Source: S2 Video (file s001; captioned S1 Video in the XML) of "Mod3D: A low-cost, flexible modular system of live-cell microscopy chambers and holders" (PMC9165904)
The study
The authors design 3D-printed, glass-bottomed chambers for live-cell microscopy and test whether cells can be grown and imaged in them.

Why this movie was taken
It is an example of the chambers in use. Live human RPE1 cells (hTERT-immortalised) were cultured and transfected for 24 h in a 22x22 mm single-well chamber, then a defined region was irradiated with a 405 nm laser at 37°C to damage DNA. Red is an anti-PARP1 chromobody (alpaca VHH fused to TagRFP) that reports endogenous PARP1 enzyme. Single-panel confocal movie, 60X oil objective. The printed clock runs from 0.297 s to 133.081 s; scale bar 10 µm. The matching figure starts immediately after irradiation; whether the movie starts at exactly that point is not stated.

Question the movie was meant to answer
Does the distribution of the PARP1 chromobody signal change after local 405 nm irradiation, and if so where and when?

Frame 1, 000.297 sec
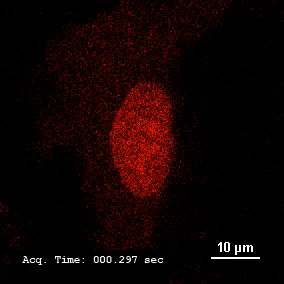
This RPE1 cell keeps PARP1, an abundant DNA-break sensor, spread through its nucleus, ready to reach damage anywhere in the genome. From other work, PARP1 moves quickly through the nucleoplasm, binding chromatin only briefly until its zinc fingers meet a DNA break. Binding switches on its catalytic domain, which uses NAD+ to build poly(ADP-ribose) chains on PARP1 itself, on histones and on other proteins. These chains loosen chromatin and recruit repair factors such as XRCC1, and self-modification helps release PARP1. The 405 nm laser creates damage in one part of the nucleus, so the test is whether PARP1 gathers there, and how fast.

The chromobody binds the cell's own PARP1, so its signal follows the endogenous enzyme, plus any unbound probe. Here it fills the oval nucleus, roughly 13 by 24 µm, far more strongly than the cytoplasm, as expected for a probe held there by a nuclear target. The weak cytoplasmic haze is probably chromobody without PARP1. Slightly brighter patches within the nucleus could be nucleoli, where PARP1 is often enriched, but the noise makes this uncertain. No stripe or focus stands out, so PARP1 has not visibly concentrated at damage: either the laser has not yet fired, or recruitment is still too slight to see.

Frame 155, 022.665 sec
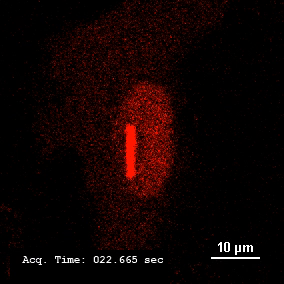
PARP1 is already gathering in a laser-hit stripe on one side of this nucleus, and the surrounding pool is being drawn down. The label stays spread through the nucleus until 11.6 s, dimming by about a tenth, mostly imaging bleaching, so the first frames were a pre-damage baseline. By 22.7 s a saturated bar, about 2 by 11 µm, lies in the nucleus. Label beside it, on the side nearer the nuclear edge, has fallen to about half, while the far side and poles have lost little. The cytoplasmic haze does not fall, so general photobleaching is a poor explanation.

Capture of mobile PARP1 at fresh breaks fits best. In other cells this chromobody accumulates at 405 nm damage within seconds (PMC4780744, PMC12913851), and bleaching alone would leave a dark stripe, not a saturated one. The gap between 11.6 and 22.7 s is twice the earlier spacing, so irradiation probably took place in it. Straight sides follow the irradiated shape, but recorded 405 nm light could look similar; a stripe that later moves with the cell would exclude that. TagRFP bleached during irradiation may add to the nearby loss.

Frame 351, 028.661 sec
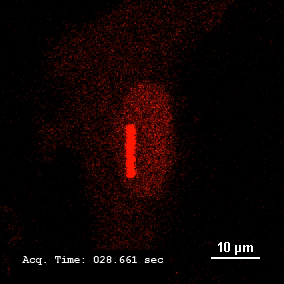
The laser-hit region is now drawing down the chromobody-labelled pool from the whole nucleus, not only from its surroundings. Between 22.7 and 28.7 s the nucleoplasm beyond the bar, on the side farther from the damage and toward both poles, fades to roughly 70 to 85% of its starting signal, while the strip between the bar and the nearer nuclear edge is already below half. The cytoplasmic haze falls by only about 5%, so the loss is mainly nuclear.

A loss reaching several micrometres within seconds implies that most labelled PARP1 is mobile and exchanges through the nucleoplasm, as reported in other cells. Breaks that trap PARP1 as it diffuses past would produce this graded loss. Continued 405 nm bleaching of passing molecules, as in a FLIP experiment, could also do so, but images now come every 2 s or so and irradiation had probably ended in the longer pause before 22.7 s. The bar is saturated throughout, so the amount of PARP1 accumulating inside it cannot be measured.

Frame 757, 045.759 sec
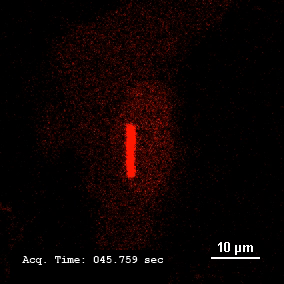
The mobile chromobody-labelled pool keeps draining toward the laser-hit region. Between 28.7 and 45.8 s the nucleoplasm fades steadily, with no sudden step or recovery, to a little under half its starting signal, which is still about two and a half times the cytoplasm. The poles and the side away from the bar keep slightly more than the strip beside the near nuclear edge, as expected if molecules must diffuse to the sink to be lost.

The loss since damage has a half-time near 14 s. In other cells this chromobody builds up at 405 nm damage with time constants of about 2 to 6 s (PMC12709243, PMC12913851). Draining a whole nucleus into a stripe on one side should take longer, because distant PARP1 must first diffuse there, so capture can account for this pace. The cytoplasm dims by about 14%, perhaps from imaging bleaching, from probe leaking into the nucleus as PARP1 is captured, or both. The bar remains saturated, so its PARP1 content still cannot be read.

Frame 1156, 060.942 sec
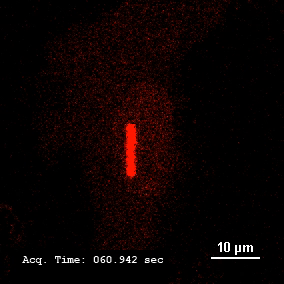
The nucleus has lost most of its free chromobody-labelled PARP1, and the loss is slowing. Between 45.8 and 60.9 s the nucleoplasm dims by about a fifth, without a step or rebound, to a little over a third of its starting signal and about 2.2 times the cytoplasm. The early gradient has nearly gone: the strip beside the near nuclear edge and the far side now keep about the same fraction, with the poles slightly higher. Diffusion is therefore evening out what remains as the flow into the damage weakens.

A sink that removes molecules in proportion to those still arriving would give this tapering decline, as would breaks that are filling up. No recovery is visible, so neither PARP1 release from damage nor import of fresh probe outpaces the loss. In other cells the chromobody leaves ion-induced damage over minutes and is hardly detectable there by 420 s (PMC4780744). Here the bar stays saturated and the same size, so partial release within it would go unseen.

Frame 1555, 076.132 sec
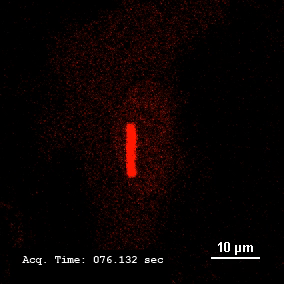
The nuclear pool has almost levelled off: between 60.9 and 76.1 s the nucleus dims by less than a tenth, only slightly faster than the cytoplasm. It remains about twice as bright as the cytoplasm, shows no rebound, and the remnant is spread nearly evenly through the nucleoplasm.

This floor probably reflects balance rather than exhaustion. In other cells PARP1 bound at laser damage exchanges with a half-time near 5 s, measured one minute after irradiation (PMC7515702), so captured and free PARP1 can coexist, with departures from the stripe matched by arrivals. Unbound chromobody, which breaks would not capture, could also make up part of the remnant. At about 40 kDa it is near the passive limit of nuclear pores, so probe from the cytoplasm may seep in as well. The frames do not separate these.

The bar stays saturated and essentially unchanged in width, so PARP1 retention and release there cannot be measured.

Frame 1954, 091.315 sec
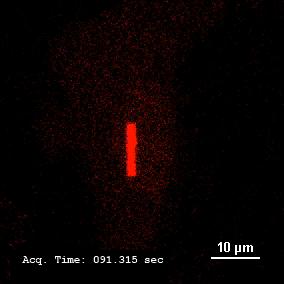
The nuclear pool sits close to its floor: between 76.1 and 91.3 s the nucleus dims by roughly an eighth and the cytoplasm by just under a tenth, leaving the nucleus about twice as bright as the cytoplasm. Imaging bleaching probably explains much of this shared decline, and slow passage of cytoplasmic probe into the nucleus could add to the cytoplasmic part. There is no rebound, so no net return of labelled PARP1 to the nucleoplasm is visible.

The bar remains saturated long after its nuclear supply has fallen. A site that only bleached passing TagRFP would not stay bright, so its persistence points to PARP1 held at breaks, unless laser light is still being recorded. The bar covers about 8% of the nuclear area, so holding most of the pool there could enrich the label nearly tenfold, enough to keep it bright. Saturation still hides any partial PARP1 release.

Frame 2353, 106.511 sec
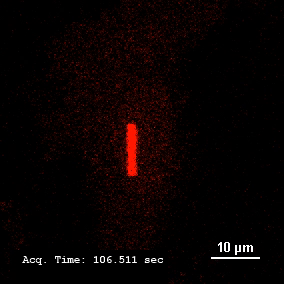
The damaged nucleus is in a near-steady state: nucleoplasmic PARP1 label shows no clear change between 91.3 and 106.5 s beyond slight dimming shared with the cytoplasm. PARP1 released from the bar, if any, is not visibly refilling the nucleoplasm. Release could be balanced by rapid rebinding, or hidden if the released molecules carry bleached TagRFP.

The bar stays saturated and about 2 µm wide, with no widening. In other cells, laser-damaged chromatin expands within seconds to minutes as poly(ADP-ribose) signalling loosens it (PMC12913851). Saturation would not hide substantial outward spread of a bright, PARP1-labelled stripe, so relaxation here is either modest or involves a fraction too dim to move the visible edge. The bar has also begun to shift, by roughly 0.3 to 0.4 µm since 28 s, in the same direction and by a similar amount as the cell around it. Recorded laser light would stay where the laser was aimed, so the signal more likely comes from PARP1 attached to the damaged chromatin.

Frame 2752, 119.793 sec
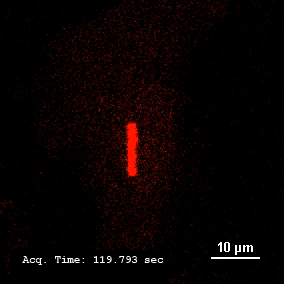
The damaged nucleus holds its near-steady state: between 106.5 and 119.8 s the labelled PARP1 outside the bar shows no rebound, and nucleus and cytoplasm dim together very slightly, probably in part from imaging bleaching.

The remaining label is shared almost evenly. At equal distances from the bar, the strip beside the near nuclear edge is as bright as the nucleoplasm on the other side, so the steep early gradient toward the damage has gone. This is what a mobile remnant gives once net flow into the stripe has nearly stopped, whether because bound and free PARP1 have come to balance or because the remnant is unbound probe.

The bar stays saturated and about 2 µm wide, so there is still no sign of broad chromatin spreading or large-scale PARP1 release. It has now moved nearly 0.5 µm since 28 s, together with the cell. Light from a laser aimed at a fixed place would not follow the cell, even if the stage had drifted, so this favours PARP1 bound to damaged chromatin over recorded laser light.

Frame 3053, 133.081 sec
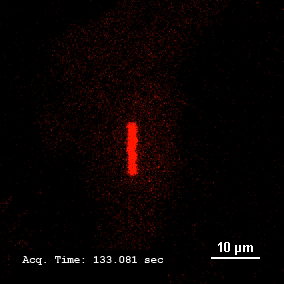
The damaged nucleus ends the movie in the same near-steady state. Between 119.8 and 133.1 s the labelled PARP1 outside the bar neither rebounds nor clearly falls further, and the bar stays saturated and about 2 µm wide, so large-scale PARP1 release or broad chromatin spreading is still not visible.

The chromobody distribution therefore does change after irradiation. It shows no stripe until at least 11.6 s, the bar is present by 22.7 s, and the nucleoplasm loses most of its label over roughly the next 40 s, first beside the bar and then toward the far side and poles, before levelling off for about a minute at about twice the cytoplasm. The spread of the loss shows that most of the labelled pool is mobile and drains into one site.

Capture of PARP1 at DNA breaks is the best explanation, as in other cells. The bar has kept its place in the cell while both moved by about 0.5 µm, so recorded laser light is unlikely. TagRFP bleaching probably adds to the loss. An unsaturated stripe and an undamaged bleaching control would show by how much.

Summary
PARP1 patrols the nucleus, binds DNA breaks and uses NAD+ to build poly(ADP-ribose), which in other cells loosens chromatin and recruits repair factors. This RPE1 cell starts with chromobody-labelled PARP1 spread through its nucleus, and no stripe forms until at least 11.6 s. By 22.7 s a saturated stripe, about 2 by 11 µm, marks the laser-hit region. The nucleoplasmic label falls first beside the stripe, then toward the far side and poles, so most of the pool must be mobile. The nucleus-to-cytoplasm ratio drops with a half-time near 14 s, from about 4 to 2.2 by 60.9 s, then levels off near 2. The remaining label becomes nearly even and does not rebound. Nucleus and cytoplasm then dim slowly together. The stripe persists to 133.1 s and moves with the cell, which supports PARP1 bound to damaged chromatin. Bleaching may add to the nucleoplasmic loss, and saturation hides how much PARP1 binds and whether some leaves.

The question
Yes, the chromobody distribution changes. The signal fills the nucleus at 0.297 s and still shows no stripe at 11.6 s. At 22.7 s it is concentrated in one stripe, so the change begins between those times, in a gap where irradiation probably took place. Label drains from the rest of the nucleus, to about 70% overall by 28.7 s and a little over a third by 60.9 s, and then nearly stops draining, while the stripe lasts to 133.1 s. Where and when are therefore clear, to within about 11 s for onset. Recruitment of PARP1 to breaks is the likely cause. The same chromobody gathers at 405 nm damage within seconds in other cells (PMC4780744, PMC12913851). The saturated stripe gives no binding kinetics, and no undamaged bleaching control is shown.

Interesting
The stripe moves with the cell. By the end it has shifted by about 0.5 µm, and the cell around it has shifted the same way by a similar amount. Recorded laser light would stay at its fixed target even if the stage drifted, so the signal is probably attached to chromatin. Confidence is moderate, because the shift is small. Tracking a histone marker and the stripe together would test it.

The nucleoplasm keeps a floor at about twice the cytoplasm. In other cells PARP1 at laser damage exchanges with a half-time near 5 s (PMC7515702), so bound and free PARP1 may have come to balance; unbound chromobody could also remain. FRAP within the stripe, and a chromobody that cannot bind PARP1, would separate these.

The cytoplasm loses nearly half its label after damage. Imaging bleaching is the simplest cause, but probe entering the nucleus as PARP1 is captured could contribute. An undamaged transfected cell imaged in the same way would tell.

The stripe does not measurably widen: it stays near 2.1 µm. Chromatin relaxation may be modest, or hidden by saturation and fading edges, so confidence is low. Photoactivated histone, with and without a PARP inhibitor, would measure relaxation.

